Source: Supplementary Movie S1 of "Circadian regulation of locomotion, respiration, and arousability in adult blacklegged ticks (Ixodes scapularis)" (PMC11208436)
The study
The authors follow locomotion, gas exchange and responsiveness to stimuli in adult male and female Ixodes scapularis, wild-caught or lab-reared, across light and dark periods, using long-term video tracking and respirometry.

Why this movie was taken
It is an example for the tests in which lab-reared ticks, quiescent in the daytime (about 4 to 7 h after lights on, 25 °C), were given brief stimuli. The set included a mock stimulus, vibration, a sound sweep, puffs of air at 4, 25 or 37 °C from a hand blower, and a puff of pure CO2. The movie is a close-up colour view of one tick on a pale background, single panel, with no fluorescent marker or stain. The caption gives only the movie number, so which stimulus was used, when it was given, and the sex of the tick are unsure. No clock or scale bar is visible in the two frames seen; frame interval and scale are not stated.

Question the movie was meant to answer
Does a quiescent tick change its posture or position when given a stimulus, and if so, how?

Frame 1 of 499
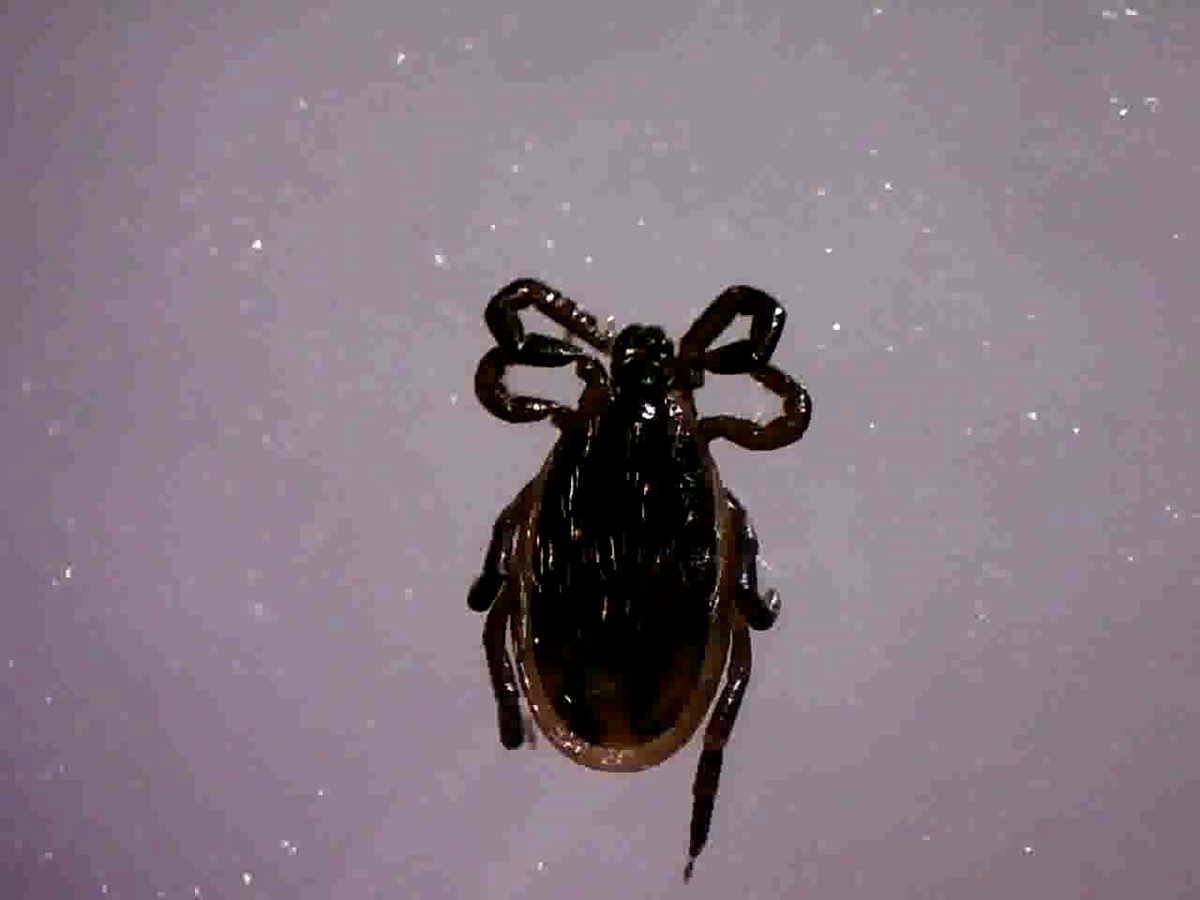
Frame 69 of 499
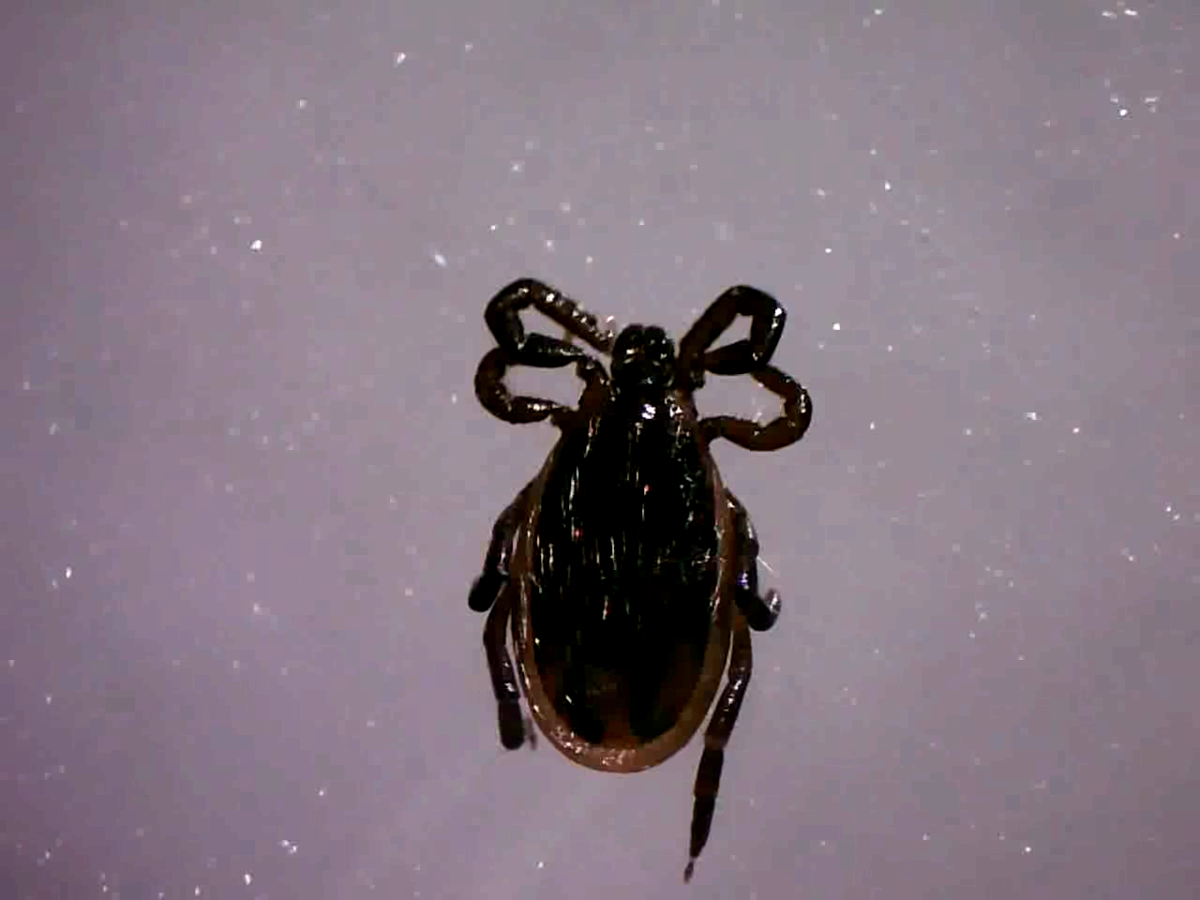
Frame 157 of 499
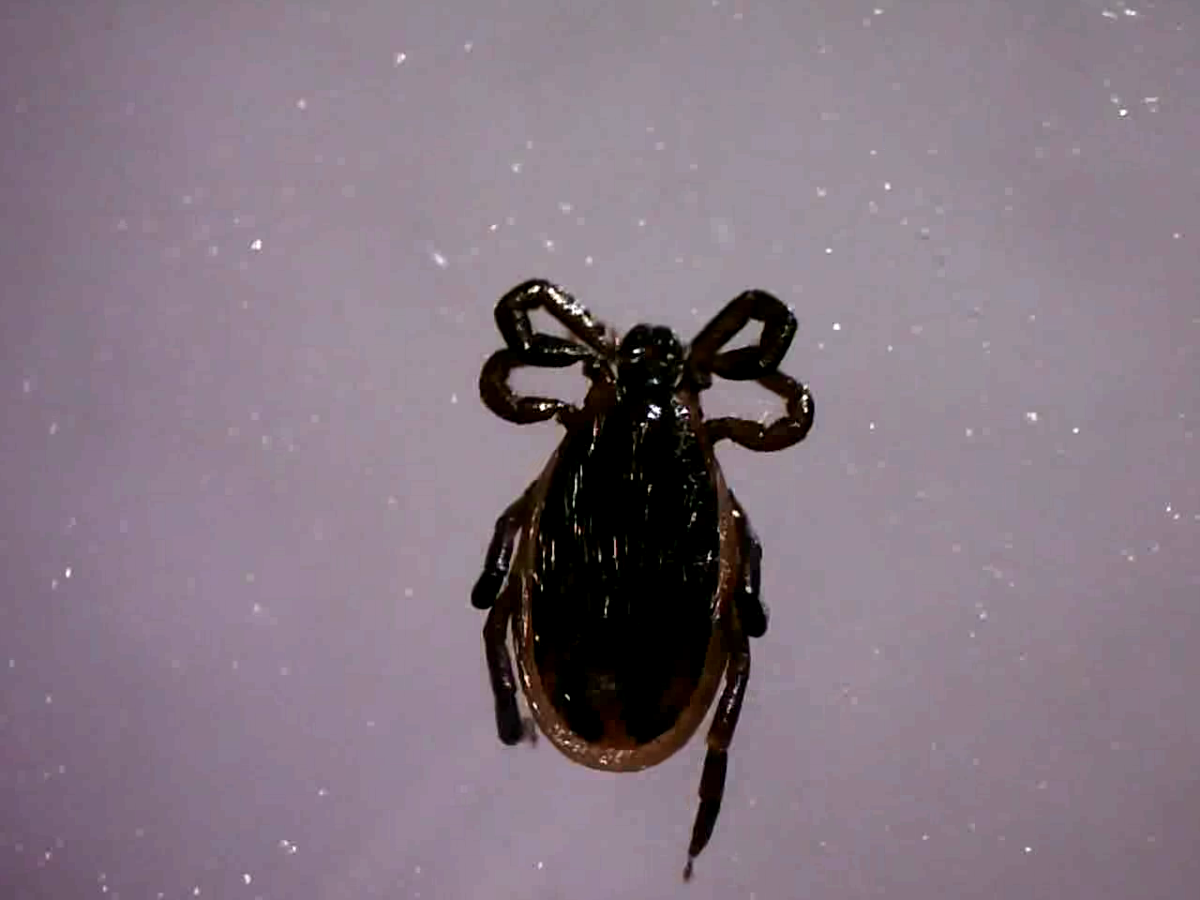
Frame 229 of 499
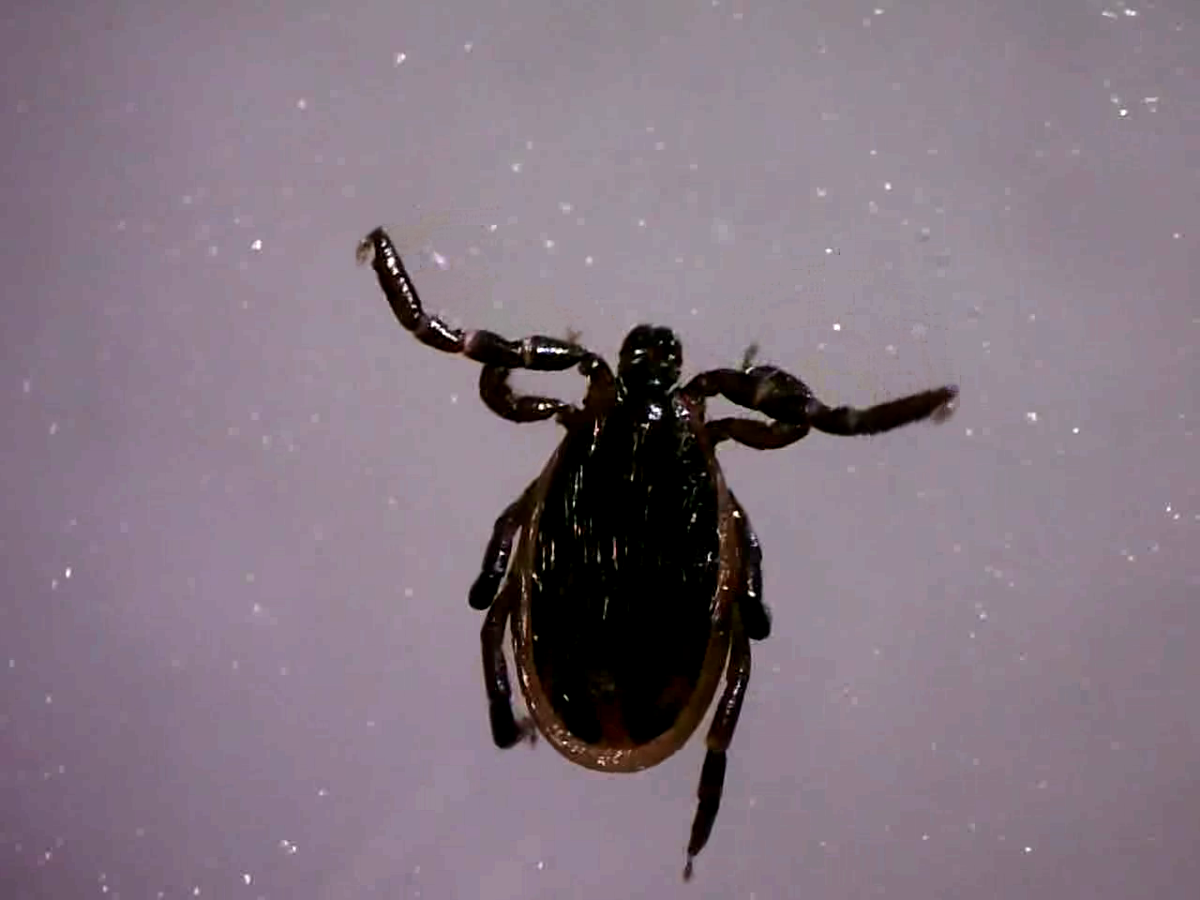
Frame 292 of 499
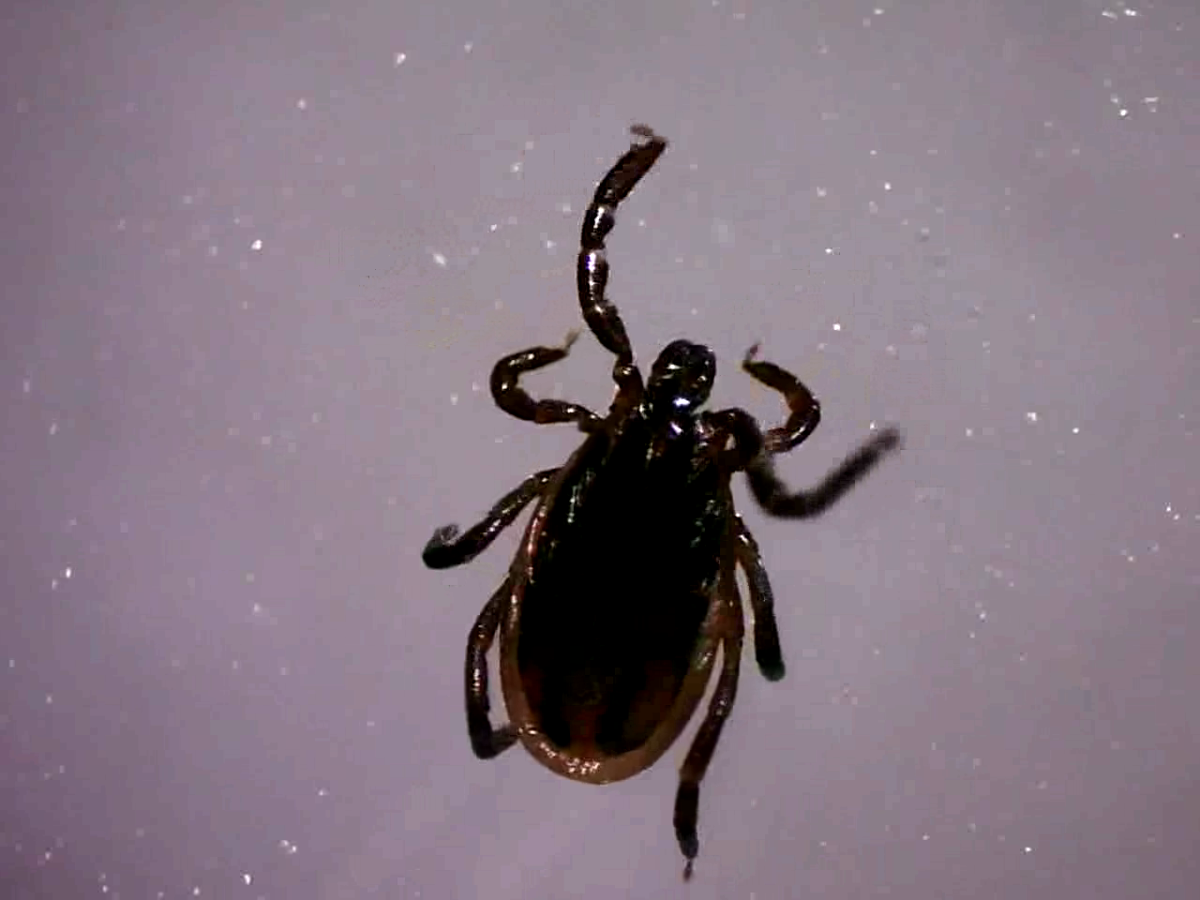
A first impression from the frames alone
Long silent delay between the probable puff and the first active movement. Seen: the veil and scene jolt begin near frame 70 and the veil clears by about frame 92. The tick keeps its resting pose, its first legs creep only from about frame 147, and they are clearly unfolding by frame 171. The earlier notes record about 85 frames between a similar veil and foreleg opening in a female in the study's other movie. Established: mechanosensory reflexes in arthropods are usually much faster than the slow arousal of a resting animal. Inference: the delay looks like slow central arousal, a slow chemical or thermal input, or recovery from chilling if the gas was cold. A reflex to the jolt fits less well. The mist makes cold or moist gas plausible, so the delay might reflect temperature rather than decision time.

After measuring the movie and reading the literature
Breathed-on resting tick waits seconds before unfolding
When a daytime-resting tick is breathed on, a leg shifts slightly almost at once, but the clear waking movement, unfolding the front legs, starts only after an estimated four to seven seconds, in both of the two ticks filmed.

What cannot be tested comes first. There is no mock, single-cue or night clip and no gas or temperature sensor, so neither the effective cue nor the source of the delay can be shown. The evidence is two ticks, selected as examples.

What is seen is simple: in 2 of 2 ticks, foreleg opening follows the veil only after a long lag. The supplementary legend names the stimulus as breath, at 5 s in the male and 4 s in the female. The veil is therefore best read as breath condensation, and recovery from chilling is contradicted.

In the male the veil rises at frames 70-72 and is gone by about 93. Right leg III passes a 0.3 px threshold at 148, the right foreleg at 151, and both forelegs are plainly open at 163. In the female the veil begins at 46-47, the left foreleg creeps from 97, and opening is plain at 126-132. First movement thus comes about 80 and 50 frames after the veil: a repeated lag, not a common latency. No frame rate was recovered; legend times imply roughly 4-7 s overall (inference).

The wait is not silent. In the male, one hind tarsus folds under by frame 76 and stays folded, and the front end remains about 5 px displaced after the scene has returned; the rear later slides about 1 px. In the female, the left foreleg moves 8.5 px relative to the head within frames 46-55 while the right moves about 1 px. So 2 of 2 ticks change posture at once. Whether this is a reflex or a push by the air is undecided; the female's one-leg shift went against my first preference for a push. More than 90% of pixels round the male's forelegs repeat between frames, so compression may hide further tiny movement.

The best account is delayed arousal by host cues in breath, about 65% likely. In the paper's groups CO2 roused over 90% of ticks, ambient and warm air worked weakly, and vibration, sound and cold air had no significant effect. Slow central arousal is only one contributor among several; lingering breath or slow mechanical arousal remain open.

The paper already reports breath arousal and the order forelegs, then walking, but scored it by the minute. PMC6707551 already uses breath with agitation to start questing. What remains new is a rough seconds-scale timing and an immediate small posture change, in two animals: a modest detail.

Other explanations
1. Chilling/cold gas: contradicted by the legend (breath). About 2%.
2. Mechanosensory response. The immediate shift (2 of 2 ticks) may be a reflex or passive push. In S1 the front and body shift too, which favours a push. In S2 one foreleg moves 8.5 px relative to the head and the other about 1 px, and it holds the new position for about 45 frames; that fits either a one-leg reflex or an uneven gust. Undecided, about 55% passive, 45% active. A mechanically triggered but slow arousal could also cause the late opening: about 20%.
3. Lag set by lingering warm, moist, CO2-rich air. S2 creep starts as the veil clears (97-100); S1 starts about 55 frames after clearing (92-94). A fixed link to fog is not supported (1 of 2), but fog is not a gas sensor. About 30% as main contributor; overlaps with the best account.
4. Spontaneous waking: about 5%; no no-breath clip exists to exclude it.
5. Codec: can hide sub-pixel creep and blurs the S1 tarsus fold by about 5 frames (refreshes at 71, 76); it cannot hide the large unfolding.

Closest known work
PMC11208436 (source, opened): same animals; reports breath arousal and the order forelegs then walking. Left over: timing in seconds and the immediate leg shift.
PMC6707551 (passages opened): nearest outside paper; ticks are brought to questing by brief agitation plus the experimenter's breath, with CO2 in breath named as the stimulus. Same trigger; it does not, in the passages read, time foreleg movement from daytime rest.
PMC10685571 (passages opened): Ixodes ricinus activity assay; nothing on breath latency found.
PMC10189596, PMC8876853 (search listings only): Ixodes orientation to CO2 with odours and to heat.
Ten searches gave no closer case; older CO2-behaviour papers outside the open collection were not readable, so absence is weak evidence.

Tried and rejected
Cold-gas reading: rejected. Duplicate frames: none exactly identical across the whole frame in S1, though most foreleg pixels repeat. First tracking script failed and was replaced. S1 right leg II shift of about 8 px (correlation 0.75) not used: not seen by eye in a check. Positive control: the tracker finds the visible S2 opening. My first draft called the immediate shift mainly passive because the whole body moved with it; the S2 leg-minus-head measurement went against that for the female, so I withdrew the preference. S2 'about 85 frames' holds for plain opening, not first creep. Literature searches in checks gave nothing closer.

